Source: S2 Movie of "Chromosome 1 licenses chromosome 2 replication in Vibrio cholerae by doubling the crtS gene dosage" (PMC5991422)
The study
Vibrio cholerae has two chromosomes, Chr1 and Chr2. The authors study how replication of Chr2 is coordinated with that of Chr1, and the role of crtS, a short site on Chr1 that binds the Chr2 initiator protein RctB.

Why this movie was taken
To follow living cells soon after crtS is removed. In strain CVC3082 the native crtS is flanked by phage ΦC31 attB and attP sites, and the ΦC31 integrase that cuts it out is switched on with anhydrotetracycline (aTc). Cells received 20 ng/ml aTc for 45 min before filming. Grey shows the cell bodies. Red spots mark the Chr2 origin region (ori2): a fluorescent ParB protein (GFP-P1ParB by the strain description, shown in red) bound to a parS site 40 kb from ori2. Chr1 is not marked. Single panel, 19 frames, one every 10 min according to the matching still figure; no clock is printed. Scale bar 2 µm.

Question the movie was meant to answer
What happens to the ori2 spots, and to cell growth and division, over time after crtS excision is induced?

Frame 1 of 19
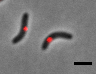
Each of these two curved *Vibrio cholerae* cells must copy and share out two chromosomes before it divides. From other work, Chr1 starts replicating first, and when its fork passes and duplicates crtS, the RctB initiator is licensed to fire ori2. Chr2's later start lets the two chromosomes finish at about the same time. Duplicated ori2 regions normally move from midcell toward the quarter positions, so each daughter inherits one (PMC10287910). The integrase induced by aTc should cut crtS out of Chr1, and the film asks whether growth and division carry on if ori2 loses that trigger.

At this point each cell holds a single P1ParB focus, near midcell in one and about a third of the way from a pole in the other. Neither cell shows a constriction. Judged by the scale bar, they are both roughly 4 µm long, long enough that two separated ori2 foci might be expected. Chr2 initiation has perhaps already been missed, but one focus could also hide sister origins that have replicated without separating. The frame cannot show whether crtS has been excised in either cell, and Chr1 is unmarked, so its state is unknown.

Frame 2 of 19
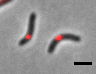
In both cells the ori2 region is still mobile but has not visibly split, so each cell continues with one resolvable P1ParB focus. Both cells have lengthened by about the same small amount, 6 to 7% in 10 minutes, and neither is constricting. Measured along each cell body, the left-hand focus has gone from near midcell to about a third of the way from the nearer pole, while the right-hand focus has moved inward to near midcell. These opposite shifts, about 0.8 and 0.6 µm, fit an unsplit locus wandering in the nucleoid better than an origin held at one address.

The right-hand focus is now broader and drawn out along the cell axis. Its sister origins may be replicated and just starting to part, which would mean that Chr2 initiation was not missed in this cell. A single locus moving or stretching during exposure could look the same; two distinct foci next would support replication.

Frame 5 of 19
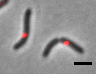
The right-hand cell has started to divide with its only visible ori2 focus lying at the division site. The constriction appears at 30 minutes, when the cell is about 5.4 µm long, as a sharp thinning near midcell to little more than half the normal width, and the P1ParB focus sits right on it. Ten minutes later the cell is nearly 6 µm long, and the focus lies almost 1 µm beyond the notch, leaving the other half with no comparable focus. Growth and septation machinery therefore did not wait for two separated ori2 regions, nor for the unsplit one to leave midcell. In *V. cholerae* SlmA-bound DNA normally delays division-ring assembly at midcell (PMC5353653), so most Chr1 DNA had probably moved apart, with too little Chr2 DNA there to stop constriction. The closing envelope or the nucleoid's own movement may then have shifted the focus to one side.

The drawn-out focus noted earlier never resolved into two, which weakens the sister-origin reading, although cohesive sisters remain possible. The left-hand cell has also lengthened by about a quarter, with one focus still off-centre and no constriction.

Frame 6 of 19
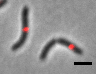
The dividing right-hand cell now treats its two halves differently: its only visible ori2 focus has moved deeper into one half, leaving the other with none. The focus doubled its distance from the constriction, from about 0.9 to 2 µm, and sits a little past the middle of that half, which is about 3.4 µm long. From other work, ParA2/ParB2 places an unreplicated ori2 near midcell in young cells (PMC10287910), so this locus is probably being centred within the future daughter. That fits better than pushing by the septum alone, though chance wandering is possible. The division site remains visibly notched, but whether the cytoplasm is sealed is unclear. If it closes like this, the other daughter probably receives Chr1 without Chr2.

The left-hand cell keeps growing, to about 5.5 µm, while its undivided focus moves from about 40% of the way along to midcell. No constriction is visible there. Growth in both cells therefore still outpaces any visible ori2 duplication.

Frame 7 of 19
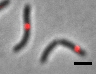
The left-hand cell keeps growing with its ori2 region still unsplit, lengthening from about 5.5 to 5.8 µm. Its single P1ParB focus has slipped from midcell to about 40% of the way along, and no constriction is visible. The locus passed through midcell without staying there or separating, which supports mobility rather than anchoring, though unseparated sisters could still share the focus.

In the right-hand cell the constriction is holding rather than advancing: the neck stays just over half the normal cell width, as it has since constriction appeared, and the halves remain joined. Further closure of the inner membrane would be too fine to see here. Both halves are slightly longer, and the one without a focus grows too, as expected if it probably inherited a working Chr1. The ori2 focus has moved outward again, from about 2 to 2.3 µm from the division site, roughly two-thirds of the way to the pole. This weakens my earlier centring idea; drift with the nucleoid or ongoing outward movement is now at least as likely.

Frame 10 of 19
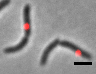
Both cells are now dividing around an unsplit ori2. In the right-hand cell the notch has become a sharp cleft over 30 minutes, and the two new poles no longer line up, as if the halves have begun to separate, though phase contrast cannot prove the cytoplasm is sealed. The half without a focus still grows, to about 3.4 µm, probably on Chr1 genes plus proteins inherited from the mother. In the other half, the focus wanders between about 55 and 70% of the way to the old pole, which argues against steady outward movement.

The left-hand cell began to constrict near midcell at 70 minutes, at about 6.3 µm, and the narrowing persists as it reaches 6.9 µm. Its single focus lay about 0.7 µm to one side when constriction appeared and is now about 1.2 µm away, so this division too is set to leave one half without a visible ori2. In both cells, growth and septation proceed without visible ori2 duplication, increasingly consistent with a missed Chr2 initiation, although unseparated sisters remain possible.

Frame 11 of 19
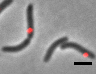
The right-hand cell has finished dividing, and its daughters have unequal visible Chr2 content: one has the P1ParB focus, the other has none. Their new poles now overlap side by side, which joined cells could not do, so the division inferred earlier is confirmed. Cell-wall hydrolases probably cut the last septal wall, and growth pushed the freed ends past each other. The daughter without a focus has lengthened to roughly 3.7 µm, so any loss of Chr2 has not yet stopped its growth. In its sister, the focus has shifted to about three-quarters of the way to the old pole, still unsplit and more polar than the range I described before.

The left-hand cell, now about 7.4 µm, is following the same course. Its midcell constriction has deepened to roughly half the normal width and a kink has formed there, as if the two halves are becoming free to bend apart. The single focus lies nearly 1 µm to one side. If the cell closes there, this division too would leave one half without a visible ori2.

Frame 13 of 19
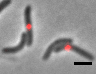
The left-hand cell has now divided the same way as the right-hand one, giving its only visible ori2 focus to one daughter. The constriction became a sharp bend within 10 minutes, and by 20 minutes the new poles overlap side by side by over 1 µm. The daughter with the focus is about 4.4 µm long, its sister about 3.7 µm. Two unequal divisions suggest that Chr2 initiation was missed while the Chr1 cycle, though unseen, probably supported septation.

In the new left-hand daughter, the focus sits near midcell in both frames after the bend appears, as expected from ParA2/ParB2 centring of an unreplicated ori2. On the right, the focus jumps nearly 2 µm in 10 minutes, from about 1.2 µm short of the old pole to the new-pole half, so ori2 there is mobile, not tethered at a pole. It remains single although that cell reaches nearly 5 µm. Its focus-free sister still lengthens, to about 4 µm.

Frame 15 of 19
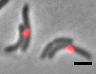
The daughters that hold ori2 are now outgrowing their focus-free sisters. In 20 minutes both focus-bearing cells lengthen by roughly a fifth, to about 5.2 and 5.7 µm, while the others gain less than a tenth, reaching roughly 3.9 and 4.3 µm. Cells lacking Chr2 may be diluting essential proteins it encodes, or suffering from its toxin-antitoxin genes as antitoxins decay, but bent, overlapping cells make this comparison approximate.

The right-hand focus-free daughter nevertheless starts to constrict at its middle. A cleft appears 30 minutes after its own division was first visible, at only about 4.3 µm, and is still there 10 minutes later. A cell with no convincing ori2 can therefore still enter the division cycle, probably driven by Chr1.

Both ori2 foci lie within the middle third of their cells, which favours centring. Each has become broader and irregular without resolving into two. Sister origins may be hidden there, though saturated signal could also enlarge a single focus. A weak spot near the old pole of the left-hand focus-free daughter lasts one frame and is far dimmer than either focus, so it is poor evidence for a second ori2.

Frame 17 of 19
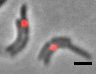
The growth gap between daughters is widening: the cells that hold ori2 keep elongating while their focus-free sisters have slowed to a few percent. Over 20 minutes the focus-bearing pair lengthens by about a fifth, to about 6.4 and 6.8 µm, whereas the others stay near 4.2 and 4.4 µm. This supports gradual dilution of Chr2-encoded products or toxin action, though neither is measured here. The midcell constriction of the right-hand focus-free cell persists without clear separation.

The left-hand focus-bearing daughter is now probably constricting too. A pale band and a shallow notch in its free margin have appeared near midcell, with the focus more than 1 µm away on the old-pole side; its sister lying alongside makes this less certain.

Chr2 still shows no visible duplication. Both foci become more compact, which weakens my suggestion of hidden sister origins. The faint signal over the left-hand focus-free cell keeps pace with its sister's bright focus, so it is probably glow from that focus. My case for centring also weakens: the left-hand focus travels about 1 µm toward the old pole and the right-hand one shifts toward the new pole, each ending about a third of the way along its cell.

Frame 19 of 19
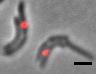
Over three hours the two starting cells have become four, yet only two convincing ori2 foci remain, one per sister pair. This fits Chr2 initiation failing while the Chr1 cycle continued far enough for one division and the start of another, though neither crtS excision nor Chr1 is visible here. The tiny signal at the far end of the left-hand pair resembles the one seen there 50 minutes earlier and is again far dimmer than either focus. It was missing in between, so it remains poor evidence for a second ori2.

The focus-bearing cells lengthen by over a tenth, to at least 7 and nearly 8 µm. The left-hand one keeps its probable midcell constriction, with the focus about 1 µm to one side, so a second unequal division may be under way. The right-hand one shows no clear constriction, although its mother constricted at about 5.4 µm, so its division has probably been delayed. Their focus-free sisters gain only about 5%, consistent with failing Chr2 functions. The cleft at the middle of the right-hand sister is still there after 50 minutes, without visible separation. That cell's sibling moves its focus to within a quarter-length of the new pole, so ori2 remains mobile, while the left-hand focus stays over a third of the way along.

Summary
From other work, replication of crtS on Chr1 licenses RctB to fire ori2, so Chr2 is copied in step with Chr1. Two cells were followed for about 180 min after induction of the integrase that should remove this trigger. Both grew, but neither visibly split its single ori2 focus. The right-hand cell was constricting by 30 min, with its focus at the division site; the focus then moved to one side, and the daughters had separated by 100 min. The left-hand cell was constricting by 70 min, with its focus already to one side, and had divided by 120 min. Each division gave one daughter the only convincing focus and the other none. Chr1 probably replicated and segregated well enough to permit septation, though it is unmarked. Afterwards the siblings diverged. Focus-bearing daughters kept elongating, to at least 7 and nearly 8 µm by 180 min, while focus-free sisters slowed near 4.4–4.6 µm. The right-hand focus-free daughter began to constrict at 130 min and the left-hand focus-bearing one probably by 160 min, but neither visibly separated. The foci remained mobile throughout.

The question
The movie answers the question partly. After induction, ori2 foci do not visibly duplicate, yet growth and one round of division continue (frames 1–13). Each division leaves one daughter without a focus (frames 11 and 13 on), and those daughters then grow slowly (frames 14–19), although one starts another constriction (frame 14 on). This fits failed Chr2 initiation after crtS loss, and other work reports under-initiation, filamentation and lethal loss of Chr2 when crtS is deleted (PMC11711613). The film does not prove it: only two cells are followed, with no uninduced control, excision is not seen, and unseparated sister origins could share a focus. A missing focus marks absence of a detectable ori2-proximal region, rather than directly showing loss of all Chr2. Whether focus-free cells die or complete another division is not shown.

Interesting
1. Focus-free daughters fall behind soon after division. The right-hand one kept pace with its sister until about 120 min; over the next hour both grew only 15–20%, against more than 60% for their sisters. Inherited Chr2-encoded proteins may be running out, or toxins may be released as antitoxins decay; from other work, Chr2 loss activates toxin-antitoxin systems that kill cells (PMC10287910). I am fairly confident of the slowing, but not its cause. Measure many sibling pairs, then repeat with Chr2 toxin-antitoxin loci deleted.

2. In the right-hand pair, the focus-free daughter constricts at about 4.3 µm, while its sister, which holds ori2, reaches nearly 8 µm with no clear constriction. SlmA bound to DNA at midcell delays division in *V. cholerae* (PMC5353653), so unreplicated Chr2 might hold back the septum in one sister and its absence free it in the other. The left-hand pair does not follow this pattern: there the focus-bearing daughter probably constricts, at about the length its mother did. Confidence is low. Image FtsZ, a Chr1 origin and stained nucleoids together.

3. The unsplit ori2 crosses midcell and once moves nearly 2 µm in 10 min. ParA2, which oscillates from pole to pole in other work (PMC10287910), may keep relocating an origin with no sister, or the nucleoid may carry it. The movement is clear, the mechanism is not. Track it at shorter intervals with and without ParA2, alongside a nucleoid marker.

